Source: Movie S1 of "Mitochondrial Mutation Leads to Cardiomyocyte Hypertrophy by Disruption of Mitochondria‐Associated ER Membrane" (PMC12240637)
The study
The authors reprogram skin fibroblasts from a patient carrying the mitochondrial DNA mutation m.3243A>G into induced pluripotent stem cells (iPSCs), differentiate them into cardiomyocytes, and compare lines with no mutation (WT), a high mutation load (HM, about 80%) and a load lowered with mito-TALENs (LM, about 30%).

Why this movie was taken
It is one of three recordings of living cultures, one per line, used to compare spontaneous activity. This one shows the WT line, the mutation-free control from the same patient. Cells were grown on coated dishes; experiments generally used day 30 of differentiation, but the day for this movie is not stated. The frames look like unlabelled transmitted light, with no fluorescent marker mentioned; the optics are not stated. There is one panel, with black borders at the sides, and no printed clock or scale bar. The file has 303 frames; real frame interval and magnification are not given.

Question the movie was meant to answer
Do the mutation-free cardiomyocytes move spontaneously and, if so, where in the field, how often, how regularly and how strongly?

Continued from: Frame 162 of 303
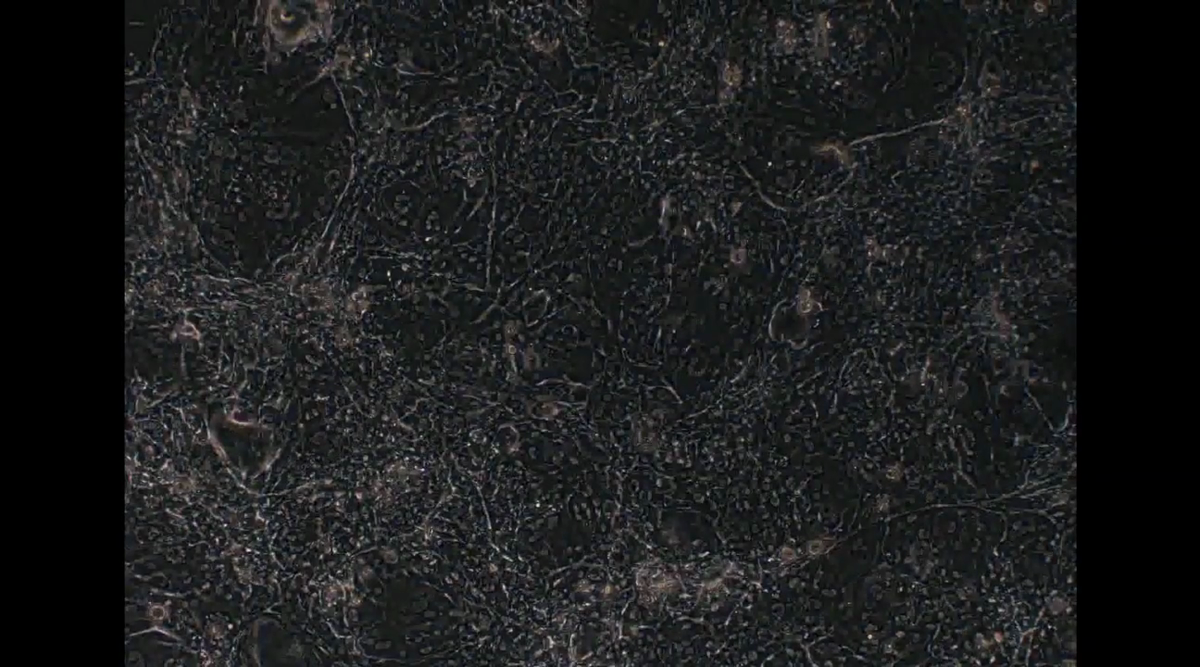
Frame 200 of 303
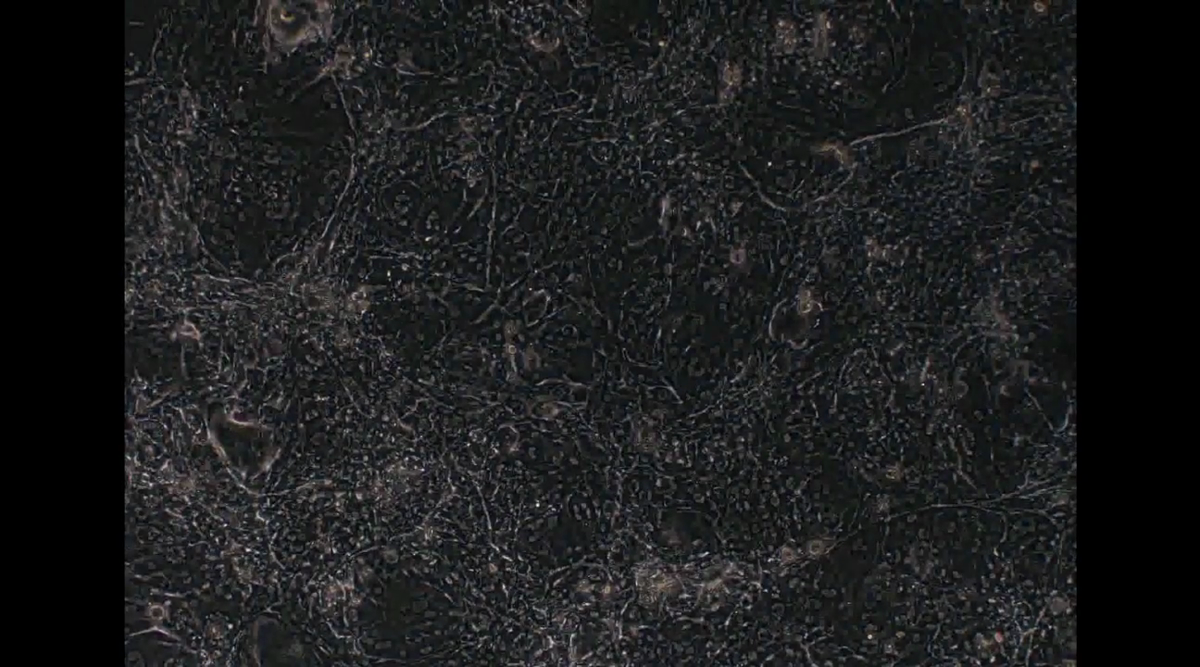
The sheet beats twice more, with maximal shortening near frames 175 and 197, and is relaxing again at frame 200. The two maxima lie about 22 frames apart; the small departures from 20 are within what uneven video refreshing can add, so I would not call them arrhythmia.

The contracting centres remain the same, including the tissue beside the triangular gap, the margin of the sparse area, the lower patch and the tissue next to the cavity-like structure. At frame 200 the clumps along the upper edge are again closest to rest, which keeps them ahead of the patches around the gap.

The tone of the gap's upper rim and its darker upper left corner vary without this rhythm, so a free edge is not revealing hidden contractions there. The gap's lower tip does move slightly with each beat, pulled by the contracting tissue beside it.

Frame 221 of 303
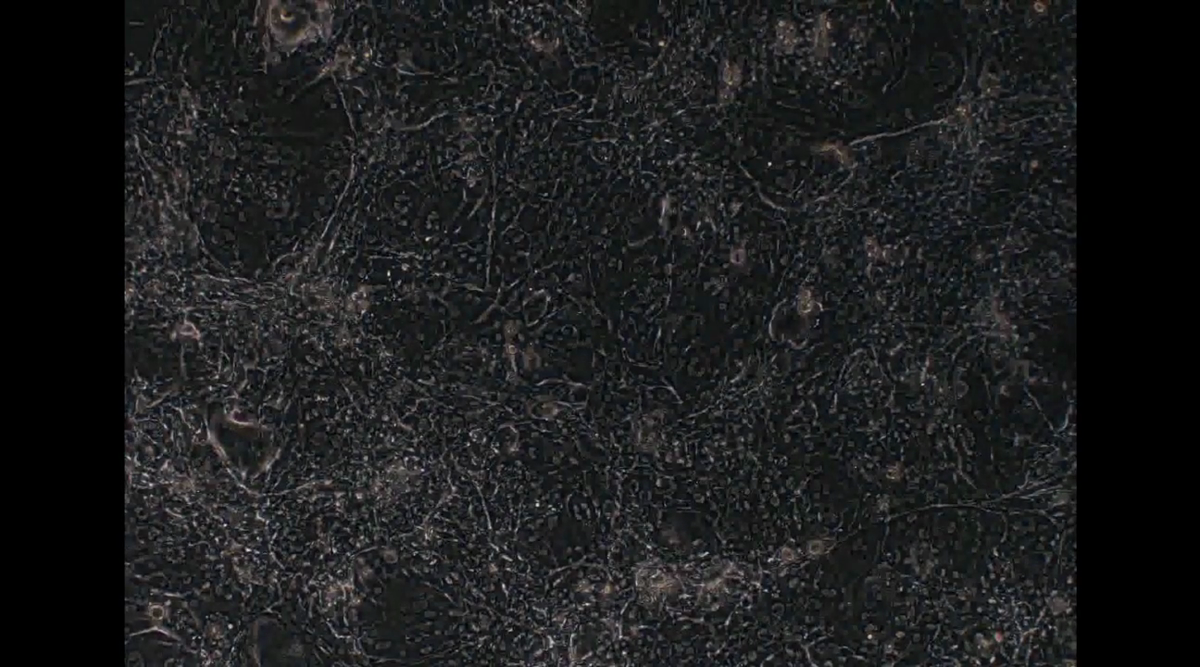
The sheet finishes relaxing and then completes most of its eleventh beat. The patches rest until about frame 208, shorten to a maximum near frame 216 and are about halfway back at frame 221. The tissue beside the triangular gap and the patch near the large lower clump move farthest, and the right-hand patches move with them slightly earlier.

The interval from the previous maximum is about 19 frames, and the distance moved resembles earlier beats. The system therefore behaves like a stable, coupled pacemaker-and-muscle sheet over more than two thirds of the recording.

The cavity-like structure and the two rounded cells are tugged only slightly. They mark tissue lying between centres of contraction. Changes at the gap's upper rim remain unrelated to the beat.

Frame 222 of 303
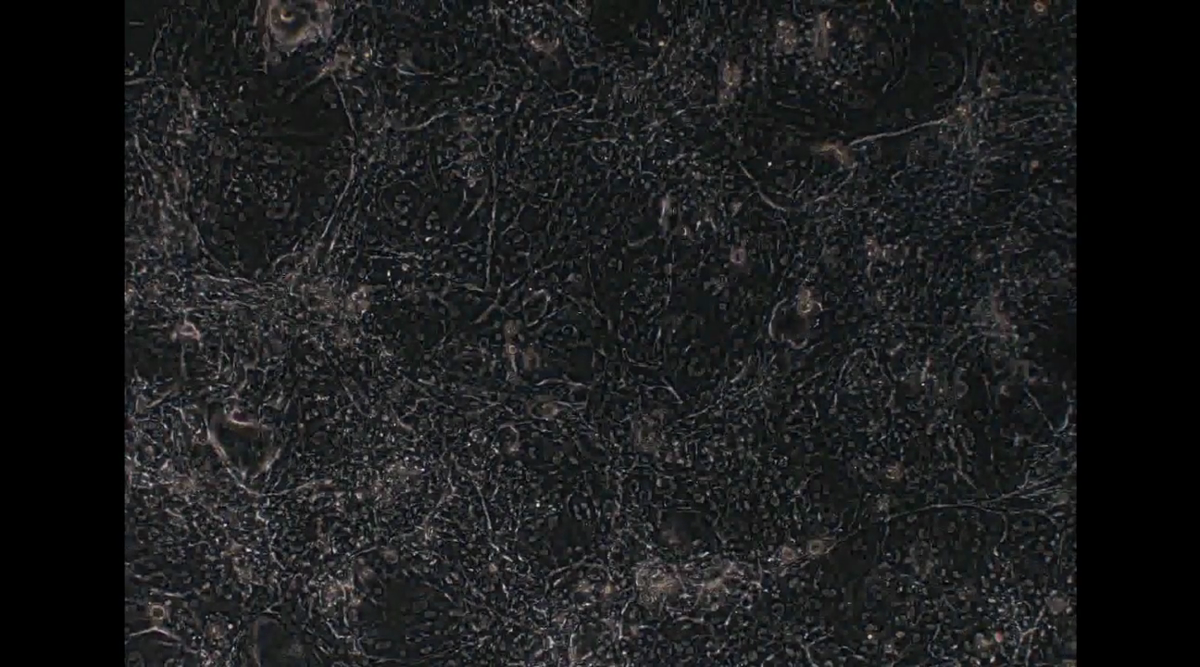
The sheet drops back to rest at the end of its eleventh beat. The patches beside the triangular gap, along the margin of the sparse area, beside the cavity-like structure, near the large lower clump and in the lower right all return outward in this step.

Two rhythms overlap in the recording and should be kept apart. Whole-field softening without movement, as at frames 126, 138, 162 and 222, recurs in multiples of 12 frames and belongs to the video encoding. Inward pull and outward recoil recur about every 20 frames and belong to the cells. When a refresh falls during relaxation, as here, several frames of recoil appear at once.

The cardiomyocytes are now probably in diastole. The gap's rim and the two rounded cells, where little moves, would not reveal this change of state.

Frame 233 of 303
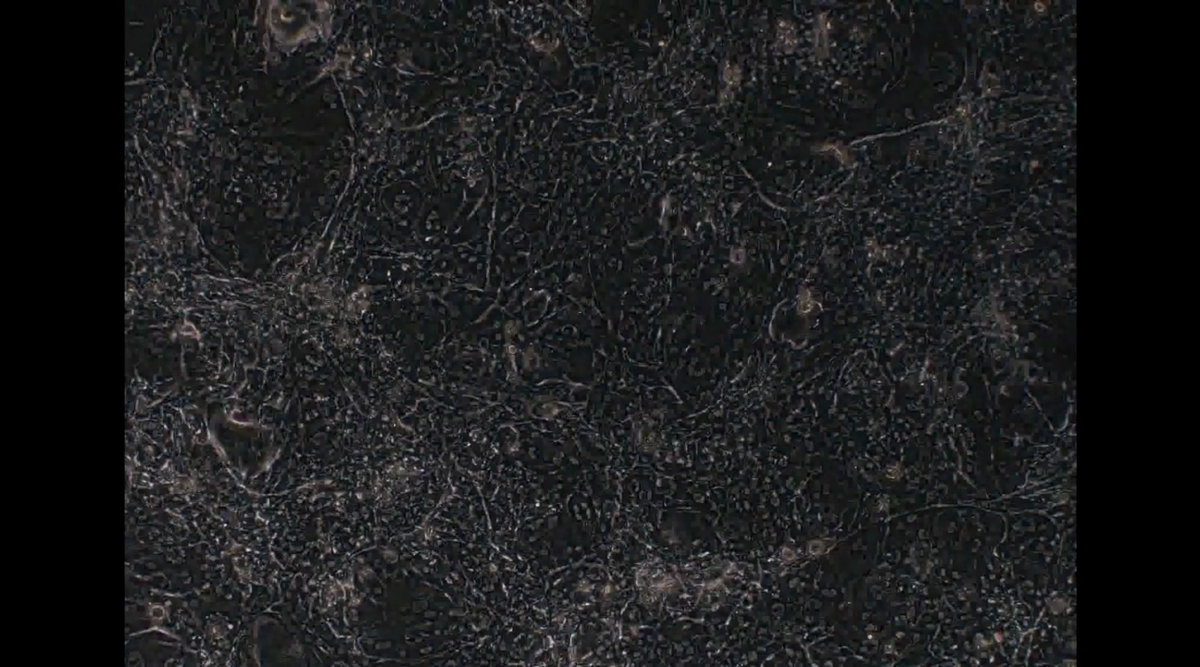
The sheet rests and then begins its twelfth contraction. The patches keep their relaxed positions until about frame 227. The tissue beside the triangular gap, along the margin of the sparse area, near the large lower clump and in the lower right then starts to draw inward, and is past the halfway point by frame 233.

The pause before this movement is probably diastole, during which pacemaking cells drift toward threshold. The roughly equal share of the cycle spent shortened and relaxed suggests a fairly brisk rate, although the real frame interval is unknown.

The oval loop of strands, the elongated clump beneath it and the slanting fibres in the central-left tissue hardly take part. Non-muscle cells or matrix could dominate there, or pulls from the centres on either side could cancel.

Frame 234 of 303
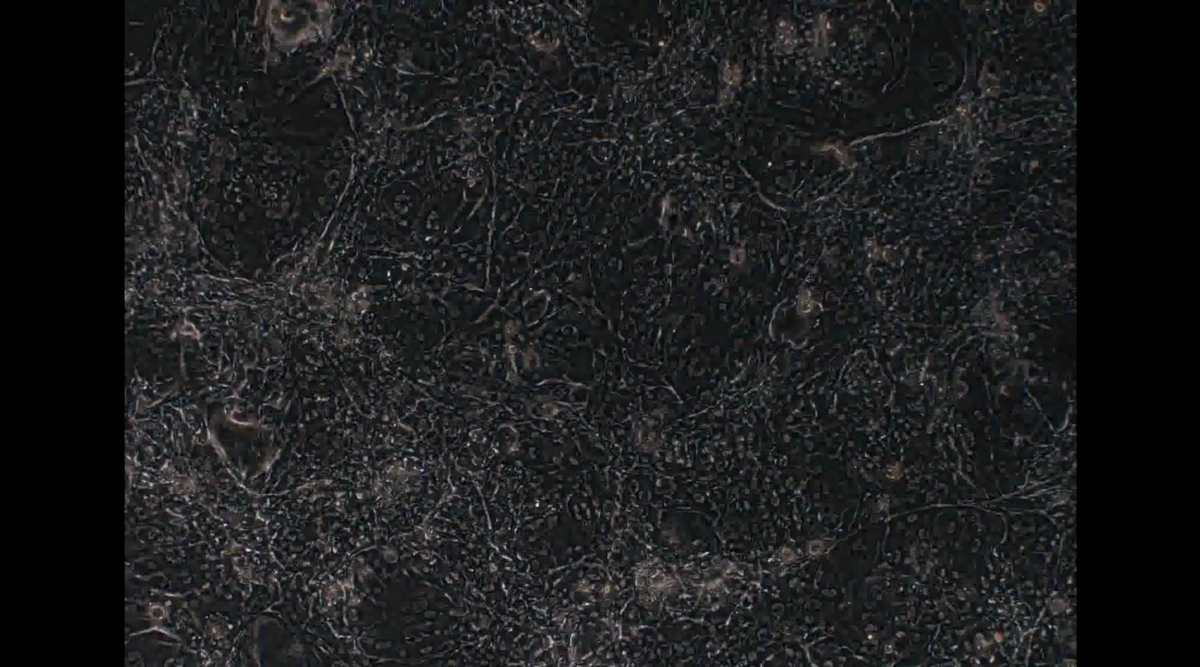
The twelfth beat reaches full shortening. The dense tissue beside the triangular gap, the patch near the large lower clump, the margin of the sparse area and the lower-right tissue all move farther inward, converging on the same centres as before. Small bodies and fibres around each centre are displaced toward it from several sides, which marks active shortening and not a shift of the dish.

The clumps along the upper edge add little in this step, consistent with their earlier start. The step looks abrupt because an encoder refresh falls on it. It comes 12 frames after the refresh at 222, yet there the tissue relaxed and here it contracts, so the cells set the direction.

The thinner, smoother look of the gap's upper rim belongs to the refresh, and the strands above the gap stay almost still.

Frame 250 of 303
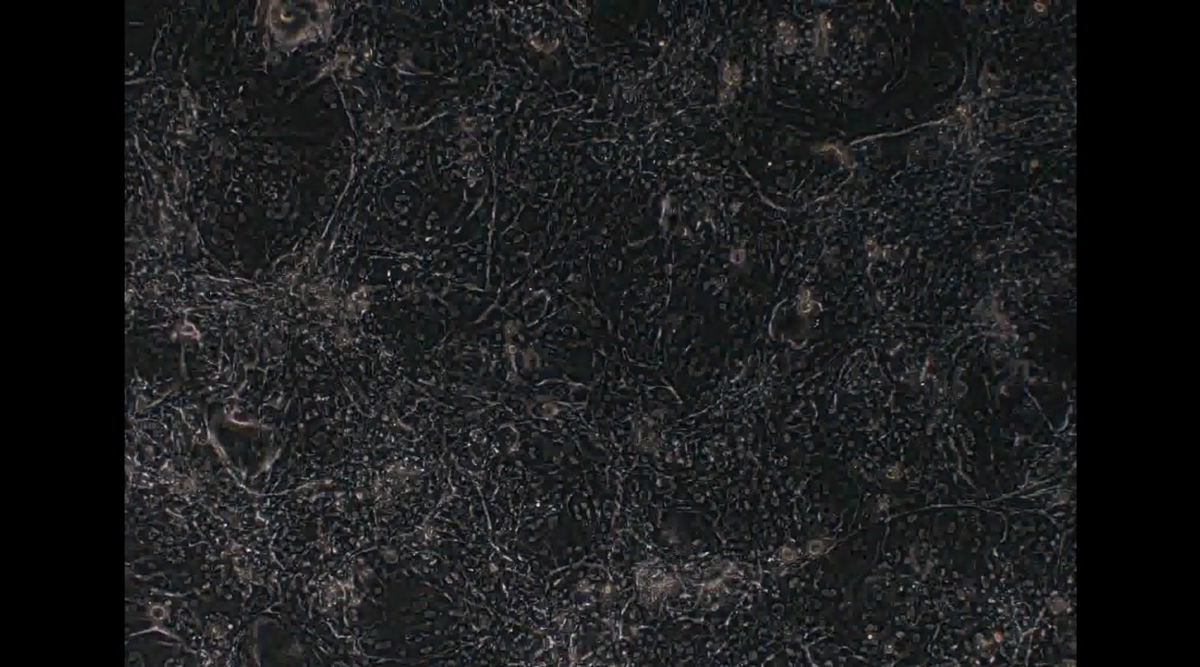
The sheet holds its twelfth contraction briefly, relaxes and nears the next beat. Shortening persists to about frame 238, the patches then spread outward, and they are at rest around frames 243 to 247. By frame 250 the clumps along the upper edge are already drawing inward again, while the tissue beside the triangular gap is still mostly relaxed.

This early move repeats the lead seen in previous cycles. A reproducible lead in one region suggests that excitation usually arrives from that side, or that those cells turn calcium release into movement sooner.

The upper left part of the gap's rim changes in tone and still differs at the end, but it neither follows the beat nor moves with the contracting tissue nearby, so image fluctuation remains its best explanation.

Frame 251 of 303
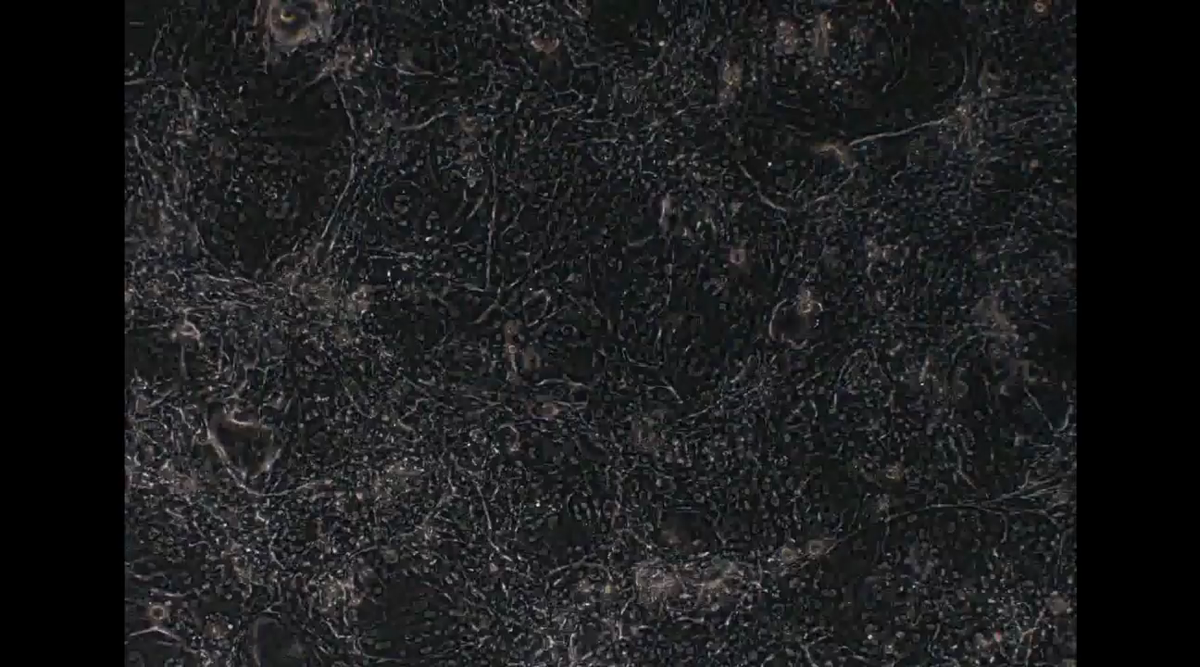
The thirteenth beat is under way. In this fully redrawn frame every contracting patch has moved inward: the clumps along the upper edge and the lower-right tissue most, the tissue beside the cavity-like structure and the triangular gap next, and the margin of the sparse area least. This is nearly the same order as in the redrawn frame at 126, so the lead of the upper and right-hand tissue is repeatable.

Orderly spread with all patches joining in one beat implies working electrical coupling across the field. Mechanical pull from neighbours could help to align the patches but would not by itself explain their separate inward convergence.

The tone of the gap's upper rim drops back as the encoder redraws the field, so its earlier change was probably image error and not thickening of the edge.

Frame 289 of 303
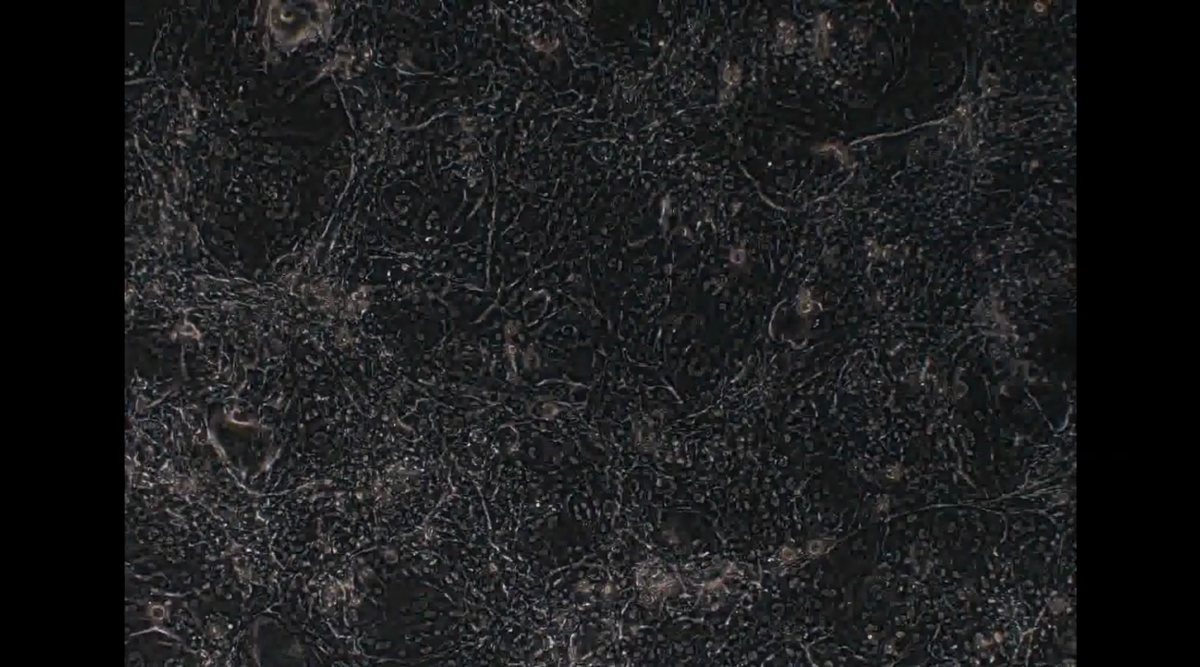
The sheet completes its thirteenth and fourteenth beats and starts another. Shortening peaks near frames 257 and 276, with full relaxation near frames 266 and 285, and by frame 289 the clumps along the upper edge are again moving inward ahead of the rest. The spacing stays near 20 frames.

The contracting centres and the distance they move have not changed noticeably. Between beats the tissue returns to nearly the same positions, so each shortening is elastic and reversible, with no lasting contracture or remodelling. Small differences in apparent strength from beat to beat tend to recur about every third beat, as expected where a 20-frame beat meets a 12-frame video refresh, so they should not be read as alternating strength of the heart cells.

The strands and piled-up cells above the triangular gap remain almost still, and the gap's upper rim still does not follow the rhythm.

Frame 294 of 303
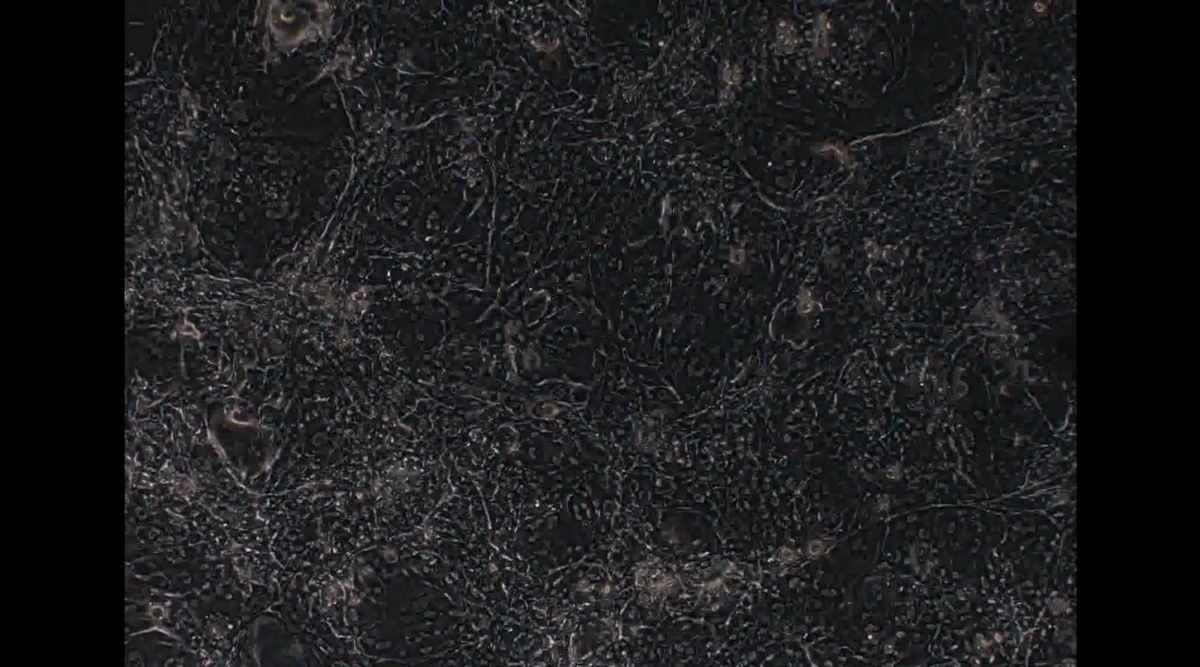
The sheet shortens into its fifteenth beat over these few frames. The tissue beside the triangular gap, along the margin of the sparse area, near the large lower clump, beside the cavity-like structure and in the lower right goes from mostly relaxed to fully drawn in. The clumps along the upper edge started earlier and add less.

The upstroke takes roughly five frames, about a quarter of the cycle, although the encoder refresh at frame 294 exaggerates its last step. Shortening of this kind needs calcium release that is nearly simultaneous across each patch, followed by cross-bridge cycling, and the inward convergence shows the force reaching neighbouring cells.

The strands and piled-up cells above the gap hold their spacing and the rim varies only in tone, so those landmarks alone would give a false impression of stillness.

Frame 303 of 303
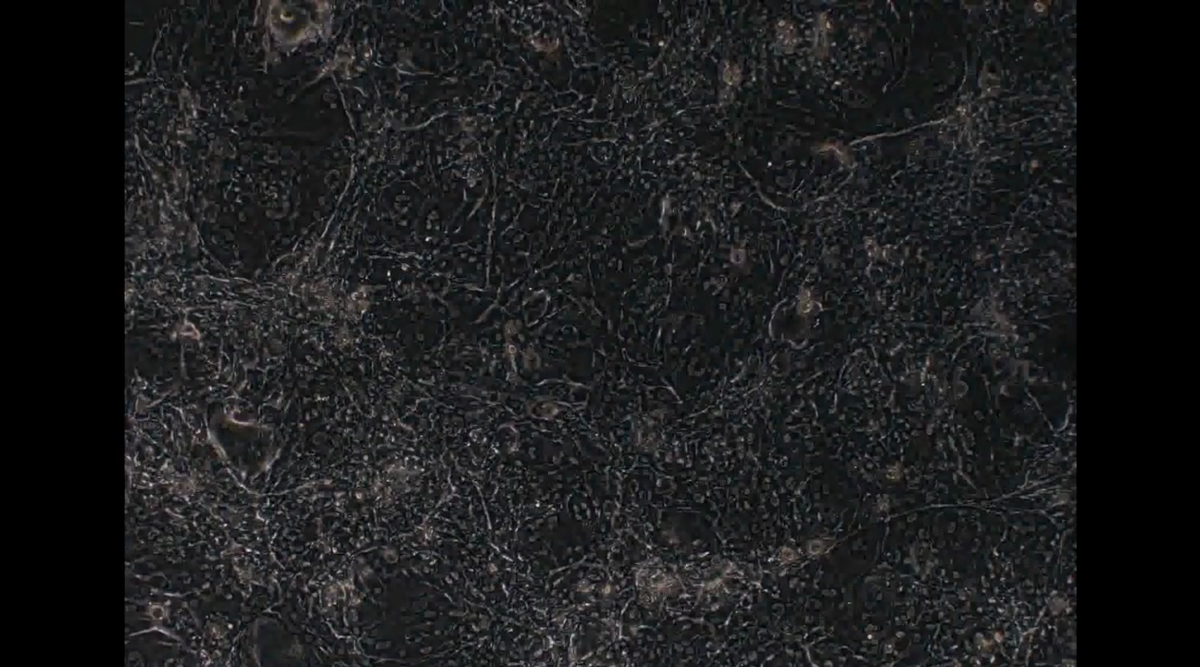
The recording ends as the sheet relaxes from its fifteenth beat. Shortening is greatest near frame 295, holds for a few frames, and the patches have spread well back toward rest by frame 303. The gap's upper rim looks slightly more bent but, as before, does not follow the beat.

Across the movie the mutation-free cardiomyocytes beat spontaneously and regularly: 15 contractions, about 20 frames apart, with intervals varying by only about 5%. Each beat draws tissue toward several fixed centres spread across the field, with the upper and right-hand tissue a little ahead. Even the strongest patches move only about a tenth of a small cell body's width or slightly more, so the visible strength is low. Dish adhesion, patches pulling against one another and non-muscle cells could all limit the movement, so small displacement need not mean weak cells.

The rate per minute stays unknown without the real frame interval, and this line alone says nothing about mitochondrial ATP supply.

